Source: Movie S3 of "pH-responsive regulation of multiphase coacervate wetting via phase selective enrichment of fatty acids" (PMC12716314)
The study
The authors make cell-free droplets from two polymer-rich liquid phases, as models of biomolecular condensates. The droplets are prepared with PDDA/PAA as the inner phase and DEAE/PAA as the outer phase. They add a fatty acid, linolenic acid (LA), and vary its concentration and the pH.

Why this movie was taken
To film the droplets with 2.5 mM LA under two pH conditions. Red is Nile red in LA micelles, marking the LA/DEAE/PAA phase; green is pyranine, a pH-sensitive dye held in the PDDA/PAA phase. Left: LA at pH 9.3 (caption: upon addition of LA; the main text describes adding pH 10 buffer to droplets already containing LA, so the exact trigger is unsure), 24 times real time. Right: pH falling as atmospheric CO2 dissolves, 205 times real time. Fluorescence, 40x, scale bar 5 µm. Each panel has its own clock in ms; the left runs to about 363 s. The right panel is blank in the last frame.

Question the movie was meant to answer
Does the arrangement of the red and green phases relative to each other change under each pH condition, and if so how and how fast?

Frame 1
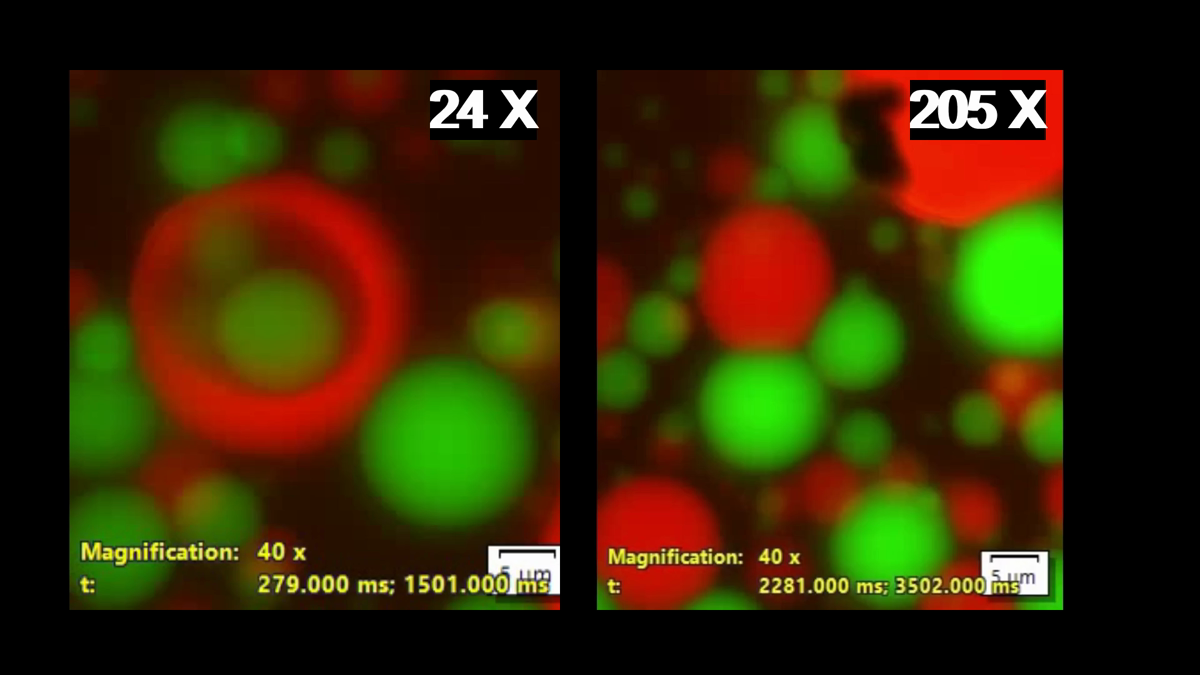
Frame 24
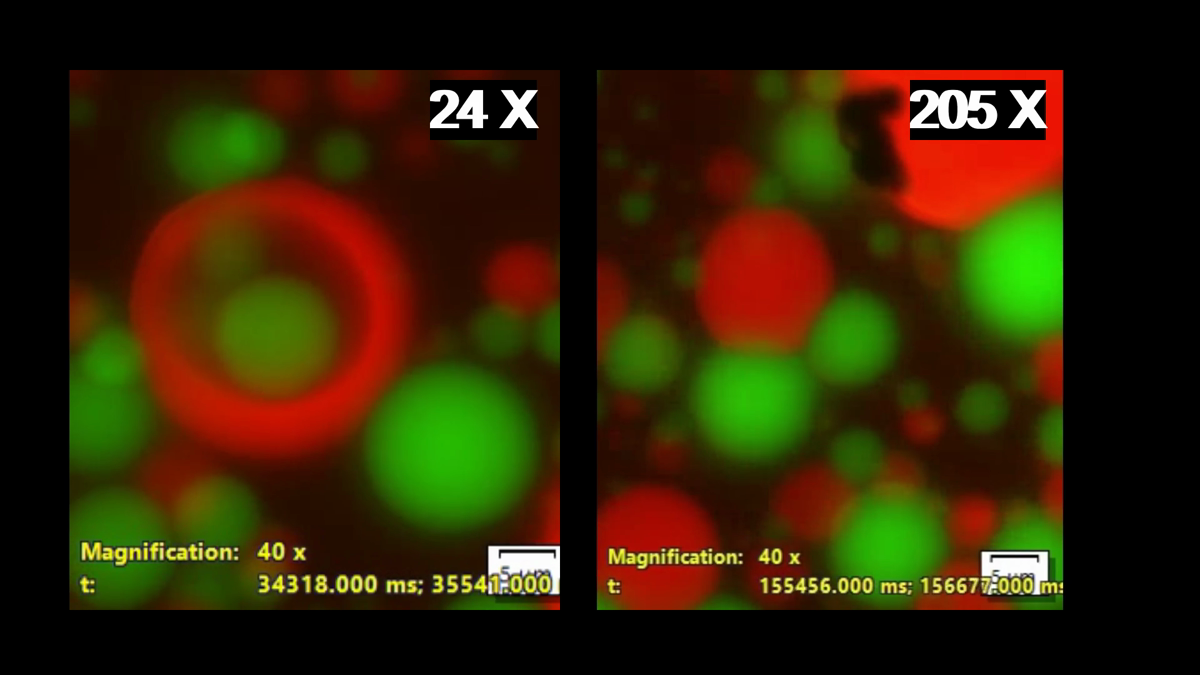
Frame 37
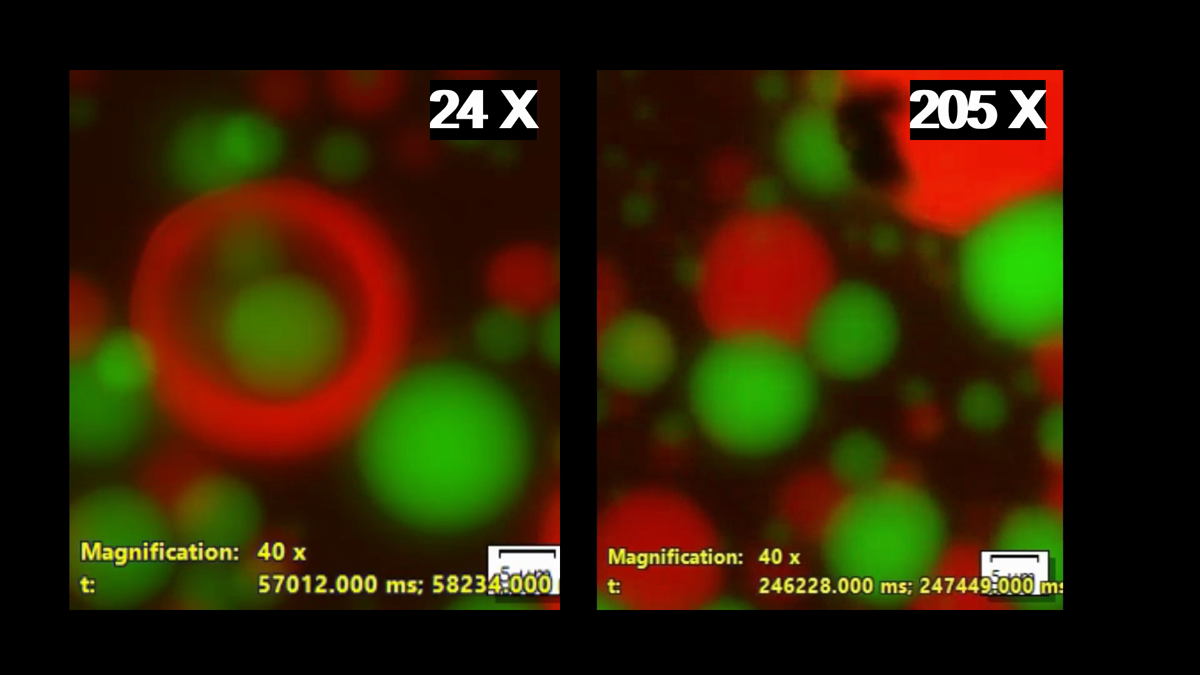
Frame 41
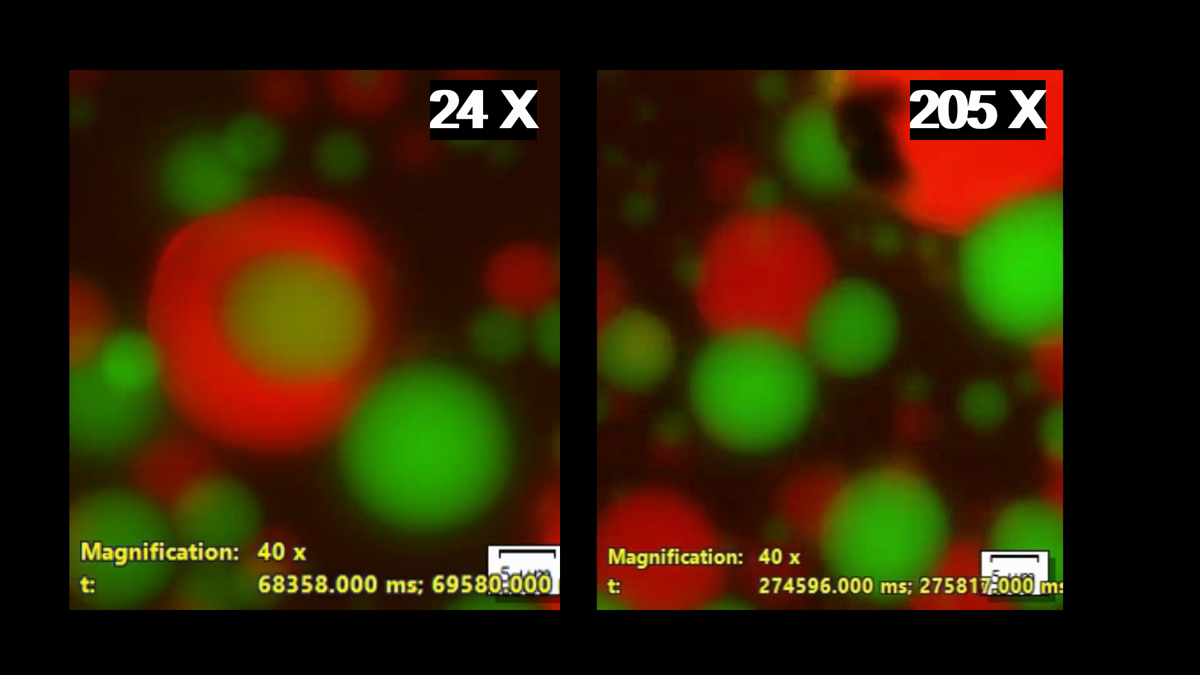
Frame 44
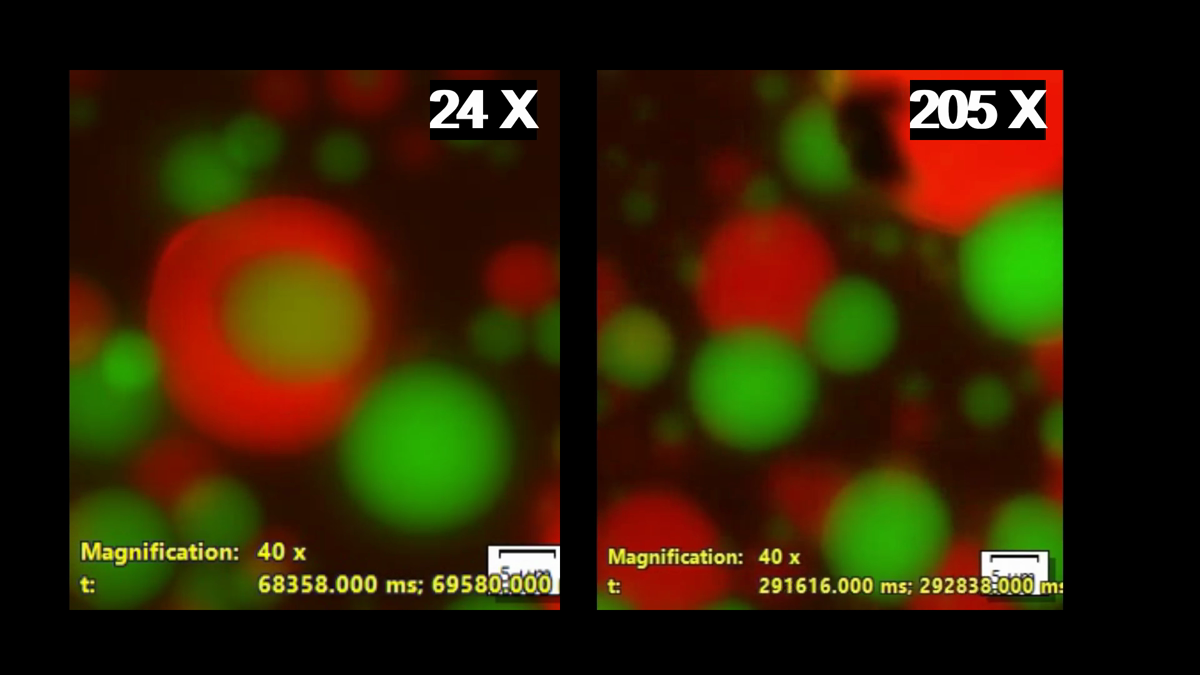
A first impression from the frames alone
The starting droplet may be an LA shell around a dilute lumen with PDDA/PAA already free inside, so expulsion may release droplets that had already dewetted. Frames: before 57 s both PDDA/PAA bodies look round, a weakly labelled space lies between them and most of the shell, and the fainter body drifts within it. Only after the interior is lost does LA close snugly around one core, which leaves within about 10 s. Inference: this resembles a double emulsion more than a wetted core-in-shell droplet. PDDA/PAA could have separated from LA inside the lumen before filming, and collapse briefly forced them into contact. The clear event would then be failure of a kinetic trap, and the true phase rearrangement would predate the movie.

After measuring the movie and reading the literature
Hollow droplet empties before releasing its trapped core
In one filmed droplet, used by the paper to show one liquid peeling off another, a hollow shell holding two smaller droplets lost its cavity in under six seconds and released one core about eleven seconds later; whether the core had already separated from the shell before filming is untested.

What cannot be tested comes first. The file begins after the cavity exists, is widefield and has no dye for the dilute phase. Whether the cores had separated from the LA phase before filming is therefore inference, and everything below rests on one droplet (1 of 1 hollow shell; 0 of 5 other movies opened show the sequence).

The droplet that illustrates dewetting in Movie S3 is not a simple core wrapped in its outer liquid. For 57 s it is a shell about 25 µm across, inner radius 96-100 px and outer 136-139 px, holding two PDDA/PAA bodies. Between exposures at 57.0 and 62.7 s it loses 20-31% of its apparent volume, comparable with the cavity minus its cores (about 24%), with integrated red steady within several per cent. A neighbour's size is unchanged. LA then closes on one core, which is outside by 74 s, 11 s later. A dilute lumen is the best reading; its emptying into the bath is inferred, because no pore was seen.

The claim that the cores were already dewetted is only partly supported. A gap surrounds 78-86% of the larger core's visible rim, but shrinks to 4-12 px at the lower right, within blur, and contact in depth is hidden. A weak red rim on part of the core could be a thin LA film or refraction. A round free PDDA/PAA droplet beside the shell suggests non-wetting conditions outside, not proof for inside. Apparent LA volume varies by about 20%, so the volume match is approximate.

Movie S1 offers a partial likeness: at least two vacuoles with apparent green droplets, one followed through frames 210-440 without release. Many vacuoles there show no core. The S2 oleic-acid droplet peels with no evident lumen, so the route is not general.

The paper shows this droplet in Fig. 3b but explains it with a plain core-shell scheme. It reports elsewhere that vacuolisation precedes dewetting and distorts its overlap score. Its supplementary images, including S19-S22, were not viewed; captions were read.

Vacuolated multiphase droplets expelling guests, and guests in an aqueous lumen, are known (PMC13182209), as is vacuole popping (PMC10275875). What remains is the timed order in one droplet. If general, a quoted dewetting time could include waiting for a shell to open; that is a hypothesis for confocal stacks started before base is added.

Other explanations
1. Gap is an LA layer poor in Nile red. Against: 20-31% of apparent volume goes in under 5.7 s and no separate residual layer is seen. Unchanged integrated red alone cannot exclude it, because such a layer would carry little red. About 0.07.
2. Wetted or partly embedded core with the lumen beside it, dewetting only after collapse. For: gap 4-12 px at lower right, within blur; contact above and below is hidden. Against: round core, gap on 78-86% of projected rim. About 0.35; not excluded.
3. Core coated by a thin LA film. For: faint rim of 2.4-4.4 grey levels on the upper-left edge, absent outside. Against: about zero or negative on the upper-right arc before collapse; could be refraction. About 0.15; overlaps 2.
4. Focus or drift artefact. Against: neighbour size constant; LA deforms to a crescent. About 0.03.
5. Cores lie above or below the shell. Against: LA closes snugly round the core, which then leaves through the shell. About 0.03.

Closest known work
Nearest opened: PMC13182209 (passages). Multiphase coacervates are reconfigured so guest droplets sit in an internal aqueous phase inside a shell; the non-membranised form becomes vacuolated and disrupts within 16 h, expelling the guests by osmotic stress. Same: guest in aqueous lumen; vacuolation then expulsion. Differs: polyoxometalate membrane or polymerisation trigger, hours, no pH-driven wetting switch. Left as new: only the time-resolved order in one droplet at high pH (lumen lost in under 5.7 s, LA closes on the core, exit 11 s later) and its bearing on how Fig. 3b is read.
PMC10275875 (passages): vacuoles in DNA droplets grow, pop and deflate rapidly; enzyme-driven, no second condensed phase in the passages read.
PMC12716314, source (opened).
Abstract or opening only: PMC4756681 (field-driven vacuolarisation), PMC9908939 (double-emulsion condensates after a composition change), PMC6189964 (double-emulsion dewetting model).

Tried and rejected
First core-finding script picked the large free neighbour; its core values were discarded and refitted in a check. One script failed on a library attribute. Half-maximum inner radii in a check are blurred by an off-centre lumen and not used. Gap values after exit (frames 45-51) are meaningless because no shell surrounds the core. Thin LA film: weak, asymmetric, undecided. Dim pyranine inside the shell (119-125, against 146 outside) as a trapped low-pH lumen: not claimed, as optics also change on exit and the paper calls such dips a vacuolisation artefact. Integrated red as proof against an LA-poor layer: withdrawn, since such a layer carries little red. Apparent sphere volumes carry about 20% error.

